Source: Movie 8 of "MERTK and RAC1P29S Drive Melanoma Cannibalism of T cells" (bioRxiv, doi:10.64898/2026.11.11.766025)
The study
The authors co-culture human melanoma lines with living or heat-killed Jurkat T cells (a leukemia T cell line), and ask whether and how melanoma cells take up other cells, and what the RAC1 P29S mutation and cell-surface receptors have to do with it.

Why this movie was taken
It is a magnified view from a live co-culture of IGR1 melanoma cells carrying their endogenous RAC1 P29S mutation (label in frame) with living Jurkat T cells, added at the start of the original recording. Melanoma cells are labelled with CellTrace-CFSE (green) and Jurkat T cells with CellTrace-Far Red (magenta), over a brightfield image (grey). Single panel; a single confocal z-slice, 20x air objective, one image every 1.5 min. The printed clock runs from 0 to 150 min, relative to the first frame shown. Scale bar 20 µm. Movies 9 and 10 use the same set-up, and the frames alone do not rule them out.

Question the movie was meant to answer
What happens to living Jurkat T cells near or touching the melanoma cells over time, and how do the melanoma cells behave around them?

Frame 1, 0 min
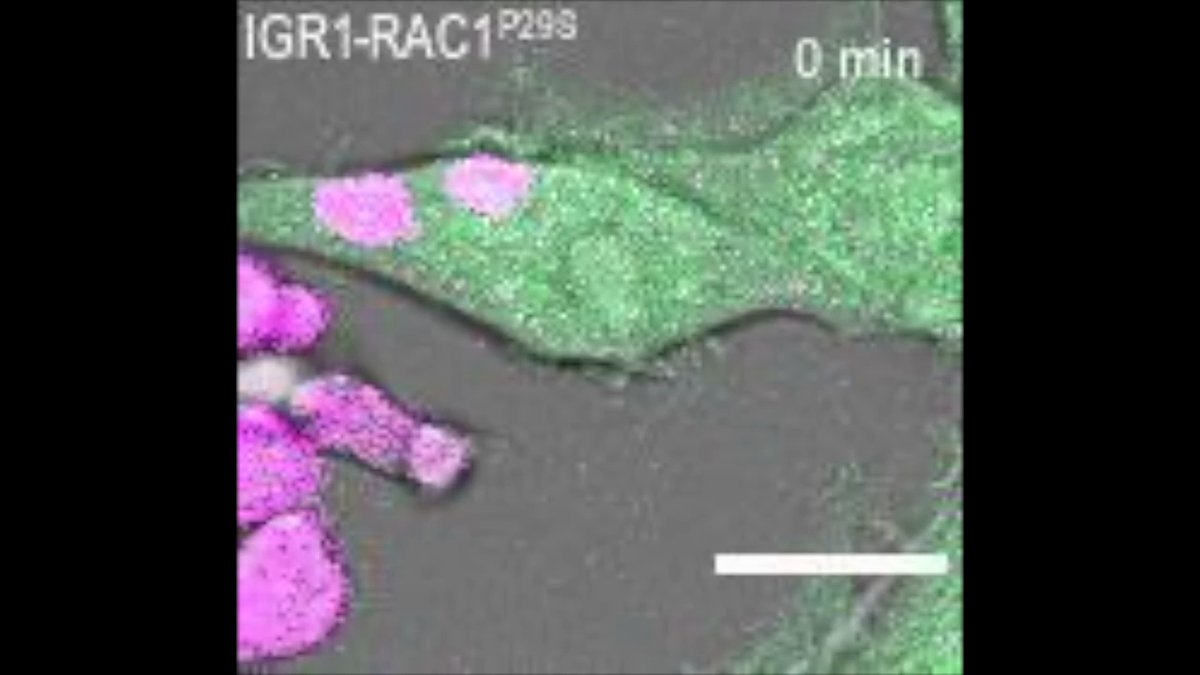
Two human cell types share this dish: adherent IGR1 melanoma cells, loaded with CellTrace-CFSE, and living Jurkat T cells, loaded with CellTrace-Far Red. Both dyes bind covalently to proteins throughout the cell, so they report cell identity and where its material goes, not viability. RAC1 switches on WAVE and Arp2/3, which build branched actin for lamellipodia, ruffles and, in phagocytes, the cups that engulf particles. P29S speeds RAC1's nucleotide exchange and keeps it active (PMC12702776), so these cells may be primed to protrude, and the experiment asks whether they also take up living neighbours.

At the start, the central melanoma cell is spread and elongated, with thin CFSE-labelled fringes along its margin that are probably lamellae or ruffles. Two Far Red bodies, about 7–8 µm across, already lie within its outline. They are probably older cargo: the longer recording of this same cell (Movie 6) shows that the clip begins about 9.4 h into co-culture, that one Far Red mass had then been held for at least 2.5 h, and that it separated into two about an hour earlier. A single optical slice still cannot prove they are fully enclosed. Outside, T cells cluster beside the melanoma cell. One is stretched and pinched, ending in a rounded knob, which could be a motile T cell's shape, a bleb or an attached fragment. It is not touching the central melanoma cell in this plane.

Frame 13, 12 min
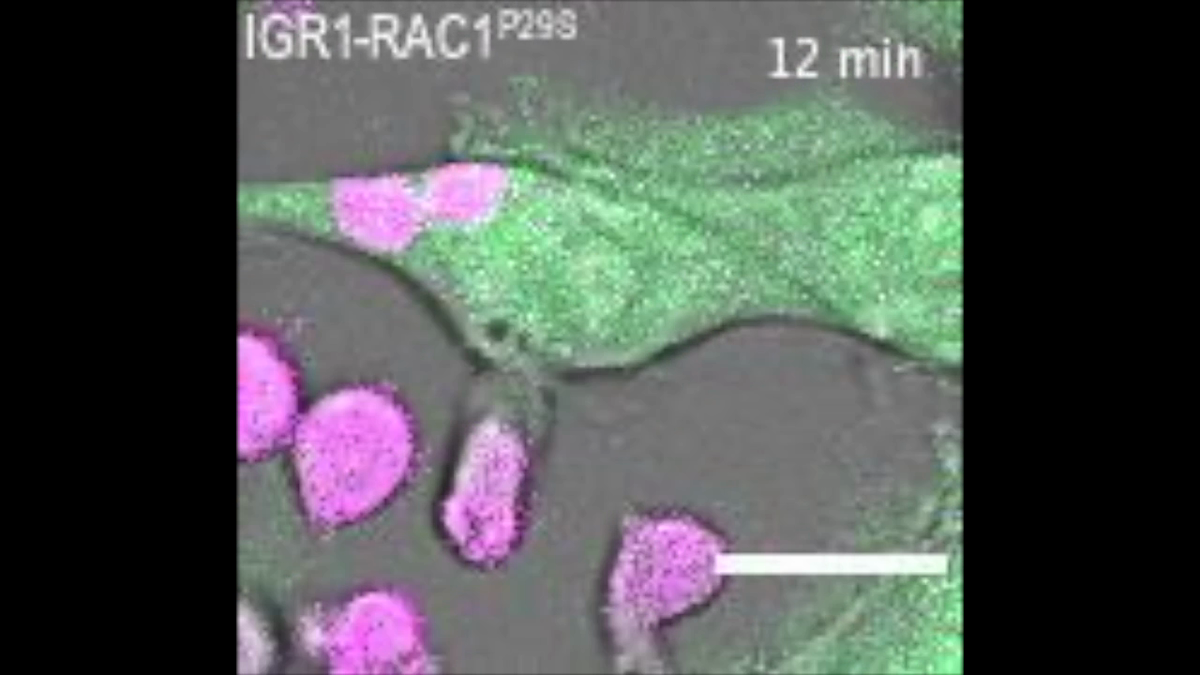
The central melanoma cell reaches out and takes hold of a living T cell. A T cell comes up to its margin by about 6 min, and a thin curl of membrane arches over it at 7 min. By 9 min a faintly CFSE-positive sheet spans about 8 µm to the T cell, which has moved away from the edge, and by 12 min the sheet flanks the T cell's near end. Extension within a couple of minutes fits RAC1–Arp2/3 actin assembly, though the retreating T cell may also have drawn adhering membrane out. This could be an early engulfing cup, but most of the T cell is still outside. Round clear spaces at the sheet's base may be macropinosomes, formed as ruffles close over medium.

The second T cell changes shape repeatedly as it moves away, so the earlier knob was probably part of a motile cell. The two Far Red bodies draw together until they touch while remaining within the melanoma outline, which supports internalization without proving it.

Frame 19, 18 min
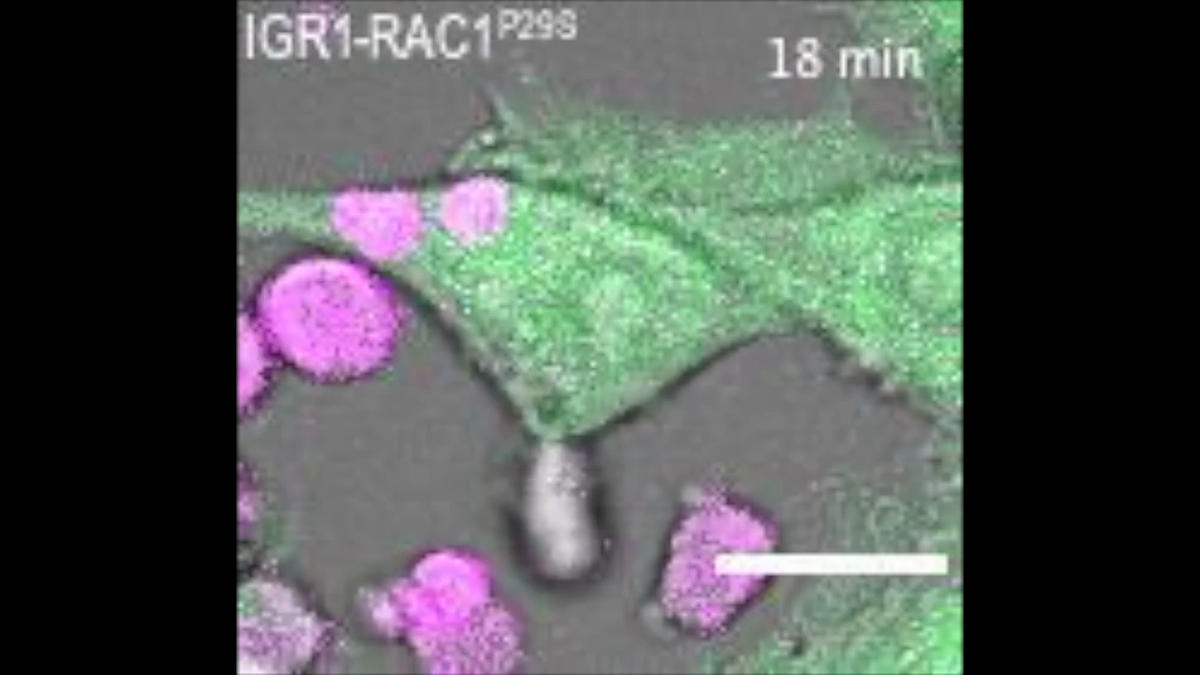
The melanoma cell keeps its hold on the T cell and advances its own body toward it, without swallowing it. At 13 min the T cell swings outward and stretches the thin sheet but stays tethered, which argues for real adhesion. By 18 min thicker, CFSE-rich cytoplasm has filled the sheet's base, and the margin has become a straight-sided point ending on the T cell. That shape suggests tension, probably from adhesion and actomyosin. The clear spaces at the base become less distinct, through shrinkage, fusion or movement out of the slice.

The held T cell loses nearly all its Far Red signal while its brightfield outline remains outside. It has probably risen out of the confocal slice, though dye loss through membrane damage is possible; no Far Red visibly enters the melanoma cell.

A second T cell crawls about 12 µm, rounds up and reaches the melanoma margin. The two Far Red bodies inside the melanoma outline separate again, so they had touched without merging.

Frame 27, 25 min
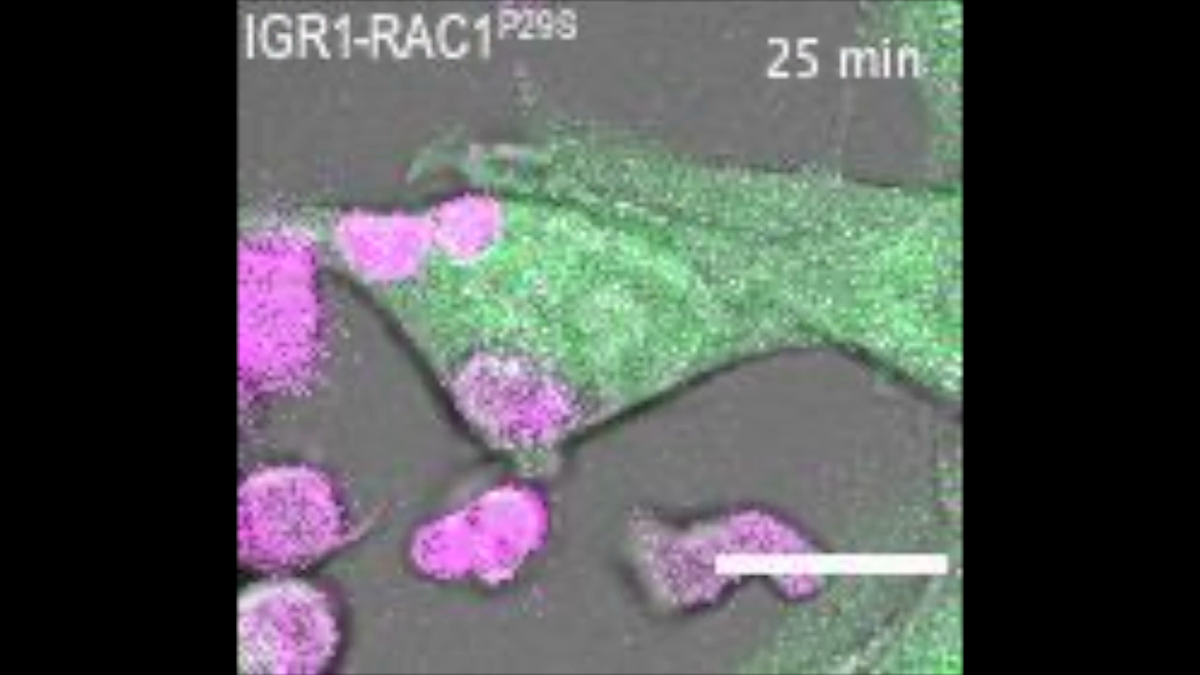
The melanoma cell raises a two-sided cup and takes the held T cell into its pointed tip. At 19 min CFSE-positive flaps reach about 7 µm out on both sides of the T cell's near half. At 21 min a rounded body sits inside the tip while a blurred lobe remains outside, as if the T cell were squeezed through a narrow opening. By 22 min a Far Red body about 8 µm across fills the tip. By 25 min it lies deeper, with little CFSE signal where it sits and a CFSE-positive plug beyond it, so cytoplasm has been displaced and membrane has probably closed behind it. The returning Far Red suggests the earlier fading was movement out of the slice rather than dye loss.

Paired flaps that rise around a target within about 1.5 min look like a phagocytic cup and fit RAC1-driven branched actin, with contraction at the rim perhaps finishing the squeeze. The T cell may also have pushed itself in, or still be partly overlain rather than sealed inside.

A Far Red cell outside, with thin membranous folds at 22 min, is probably a lobed neighbour that lay about 10 µm away until 21 min, because its earlier place is now empty; a torn-away outer lobe is less likely.

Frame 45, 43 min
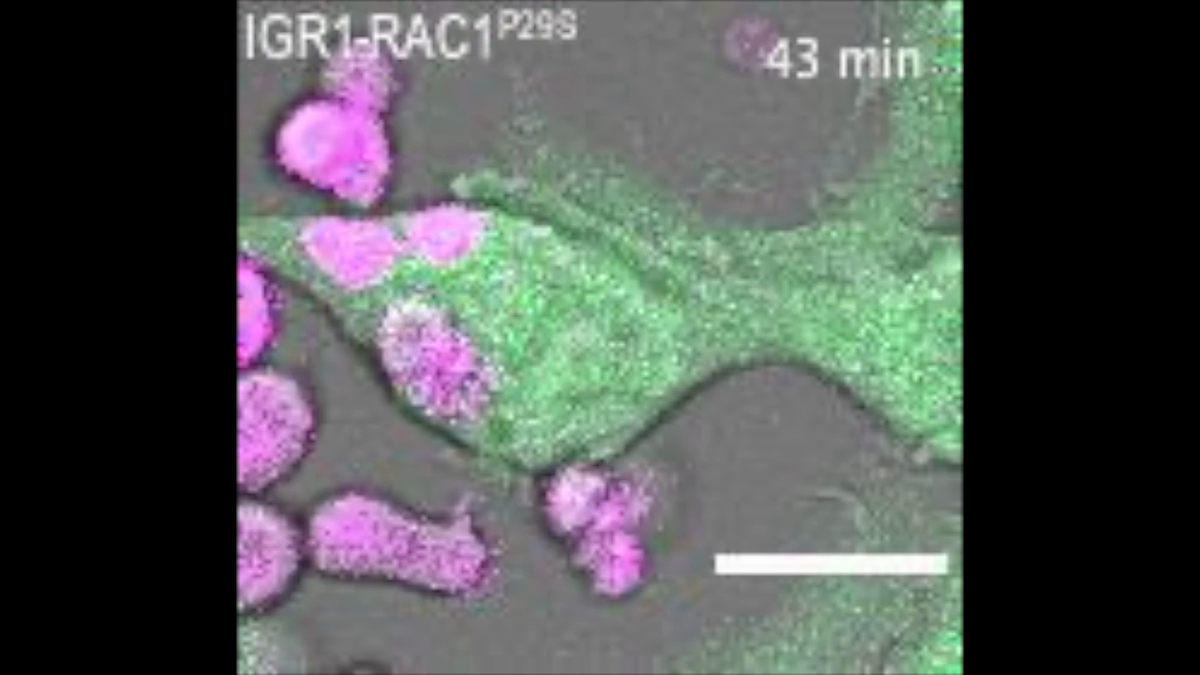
The melanoma cell carries the captured T cell away from its pointed tip and along the side of its body, which strengthens the case for engulfment. The T cell's centre goes from about 6 to 12 µm from the tip, and CFSE-positive cytoplasm comes to surround it in this plane, including a thin strip along the outer edge. Actomyosin flow or motor transport of a T cell-containing vacuole could move it, as could the T cell's own motility.

Closure was probably later than the 25 min note suggested: at 31–34 min Far Red still narrows toward the tip, next to a pale body outside, and separates clearly only by 37 min. The point then broadens, as if tension had relaxed. The lobed Far Red cluster left at the tip could be torn-off material, a blebbing T cell or new arrivals.

The captured T cell stays compact and labelled, as do the two earlier bodies, so no digestion is evident. T cells outside keep changing shape and crawling, and some reach the opposite margin.

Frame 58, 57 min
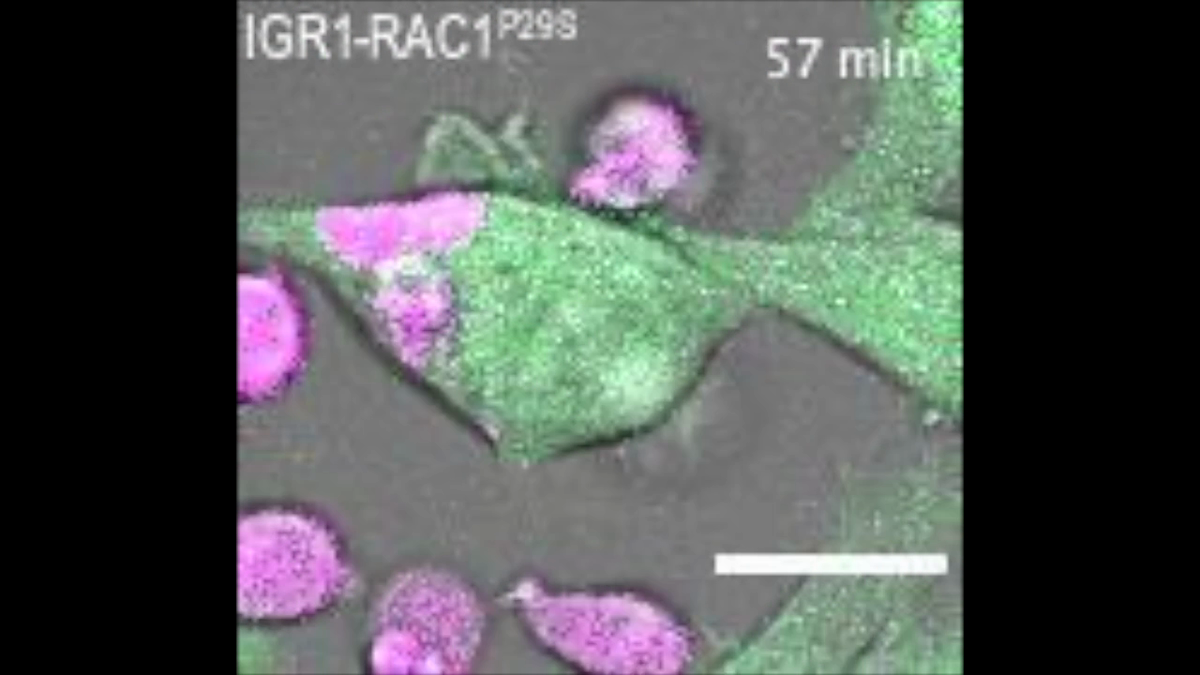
The melanoma cell gathers its Far Red cargo into one cluster. The captured T cell moves about 5 µm toward the two older bodies, which fits actomyosin flow or motor transport of vacuoles. Its section shrinks from about 12 to 10 µm long, and its Far Red turns patchy with a pale end. Early shrinkage or degradation could do this, but so could tilting in the slice. The older bodies touch by 54 min and show no boundary at 57 min; as they touched and parted before, this may be overlap rather than fusion.

Contact alone does not ensure uptake. A T cell with a lobed front probes the opposite margin and travels roughly 25 µm along it, meeting CFSE-positive ruffles around 49–52 min, yet stays outside. At 46 min the lower corner pushes a thin CFSE-positive veil about 6 µm toward a passing T cell, which moves on.

The lobed cluster left at the tip slides along the margin into the notch beside the bridge and blurs against the edge by 49–54 min. By 55–57 min a pale spot without Far Red appears just inside that edge, so the cluster may be passing over or under the melanoma cell. Meanwhile the broad lamella pulls in, leaving curled ruffles, and the bridge toward the neighbouring CFSE-labelled region narrows by about half, probably through contraction.

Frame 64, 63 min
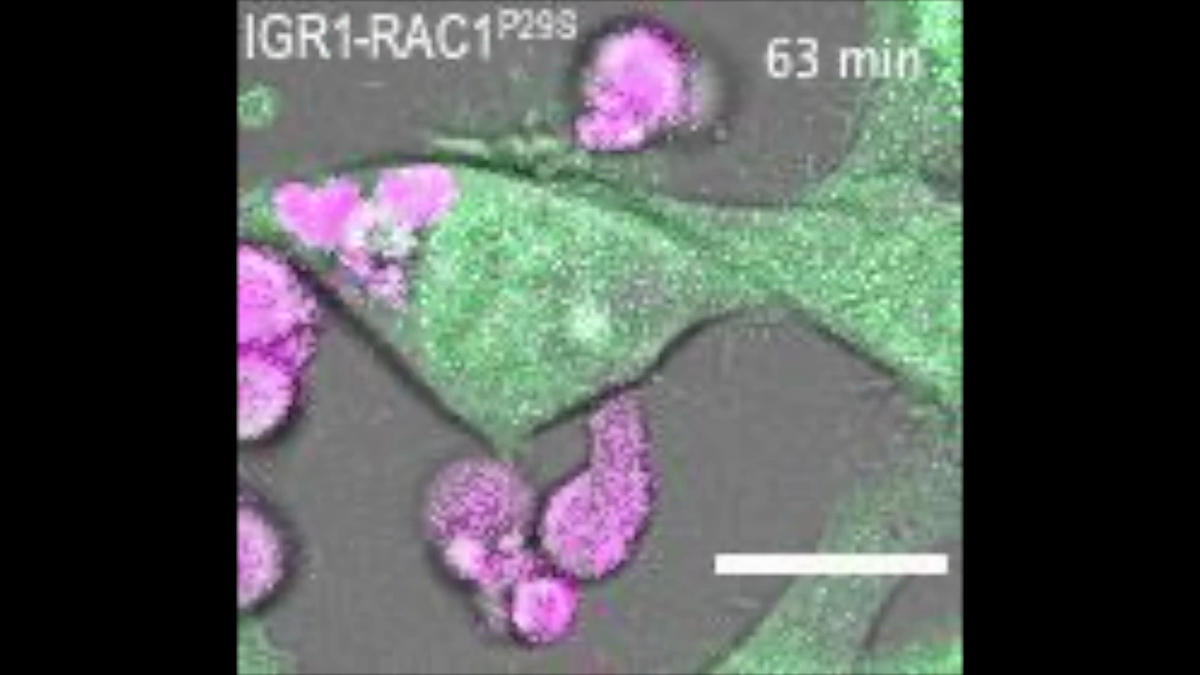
The captured T cell now looks increasingly disrupted, while new T cells reach the melanoma cell. Its Far Red breaks into small patches around a pale, granular region, yet the two older bodies stay bright, which argues against general bleaching. Membrane damage or early digestion in a phagosome could do this, but so could the T cell tilting out of the slice. The older bodies show a cleft again by 58 min and are well apart at 63 min, so they had not fused.

At its lower corner the melanoma cell extends a CFSE-positive ribbon about 4 µm toward a lobed T cell by 60 min, then largely withdraws it by 61 min. That speed fits RAC1-driven actin probing. The T cell, possibly blebbing or dying, nevertheless travels about 11 µm and abuts the corner. Its neighbour rounds up, repolarizes and sends a finger-like extension to the margin, so this contact looks T cell-driven. Neither is taken up yet.

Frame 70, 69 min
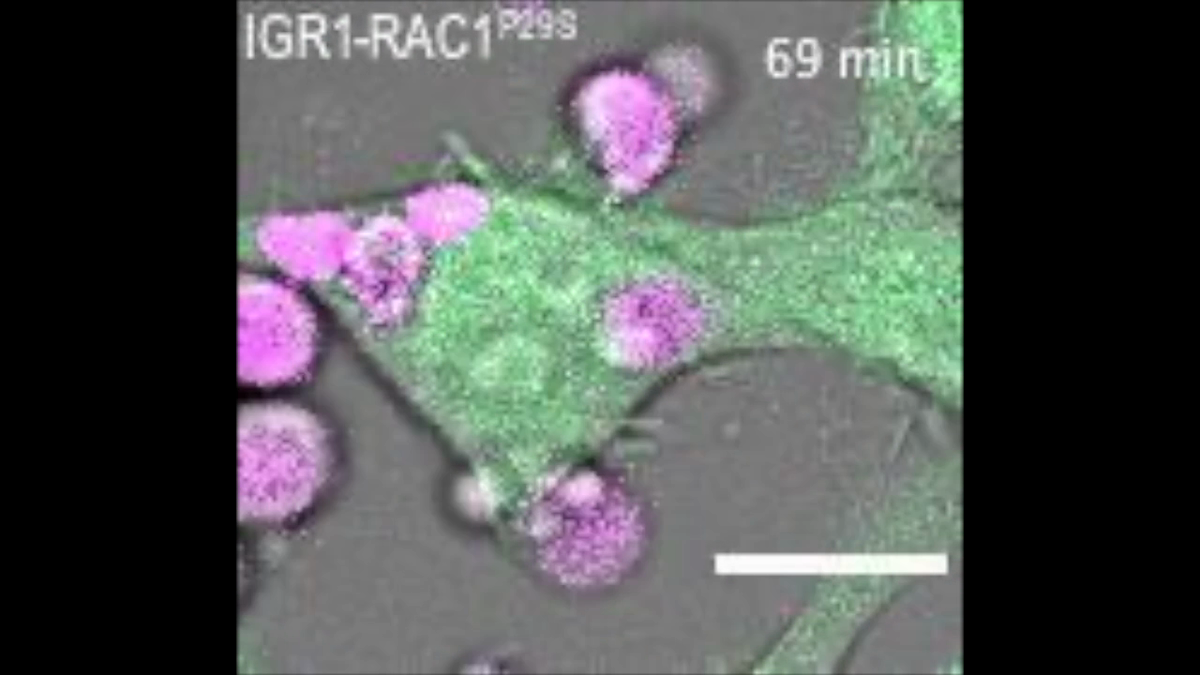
A further Far Red body, about 8 µm across, comes into view inside the melanoma outline beside its bridge. It is barely detectable at 63 min, then strengthens in place by 66 min, with CFSE-positive cytoplasm around it, and does not cross the lateral margin in this slice. It emerges about 4–5 µm from the pale spot that appeared when the lobed cluster blurred out at this notch. That cluster, drawn in over the upper or lower surface, is therefore a good candidate for its source. An older cargo, or a T cell still lying over or under the melanoma cell, could look similar. A CFSE-bright ring about 6 µm wide, probably nucleolar, also sharpens, so the plane or the cell's height has shifted.

The captured T cell regains speckled Far Red in its pale region. That weakens the earlier reading of progressive disruption and favours tilting, though it stays grainier than the two older bodies.

Contacts outside remain reversible. The probing T cell apparently lets go, since an elongated T cell crawls away from 66 min. The lobed T cell stays at the corner as a round Far Red body and a pale fragment, and a narrow CFSE-positive point extends a few micrometres between them, an adhesive hold without enclosure.

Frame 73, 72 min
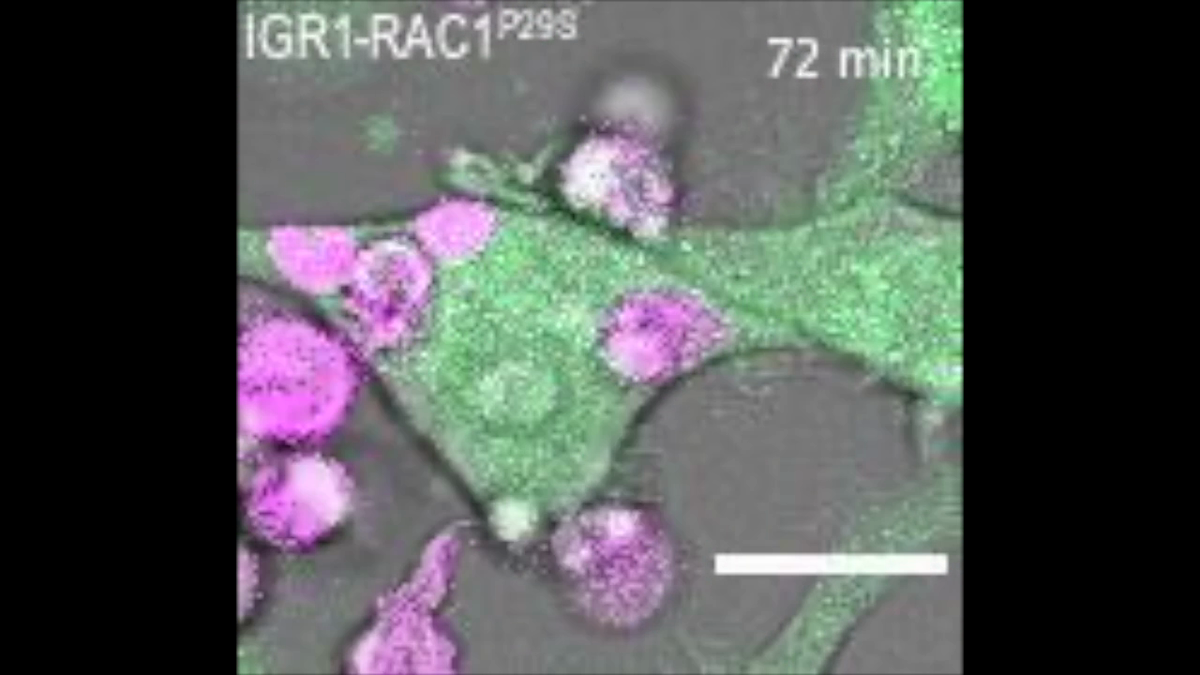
The melanoma cell's hold on the lobed T cell loosens without ending, while T cell movement brings new contacts. By 70 min the round Far Red body sits about 2 µm off the lower corner and the narrow CFSE-positive point between them is gone; a pale fragment, about 4 µm wide, stays on the tip and may be a bleb or torn-off membrane. By 72 min the round body rests against the corner's flank again. It is smooth, about 9 µm across, and carries small dense lobes, a shape typical of a dying, blebbing T cell, though no death marker is present. Another T cell comes in at 72 min with a tapered extension about 10 µm long aimed at the corner, and a large T cell abuts the long margin near the captured cell.

The captured T cell now shows a Far Red rim around a pale, roughly 6 µm interior, with a brighter patch beside it. A nucleus, internal vacuole or early breakdown could each explain this. The body near the bridge lengthens from about 8 to 11 µm, tapering into the bridge. It may be a living T cell polarizing, melanoma traction stretching it, or more of it entering the slice.

The melanoma cell's upper margin retreats about 2 µm, its cargo moving with it, and leaves curled ruffles, consistent with contraction.

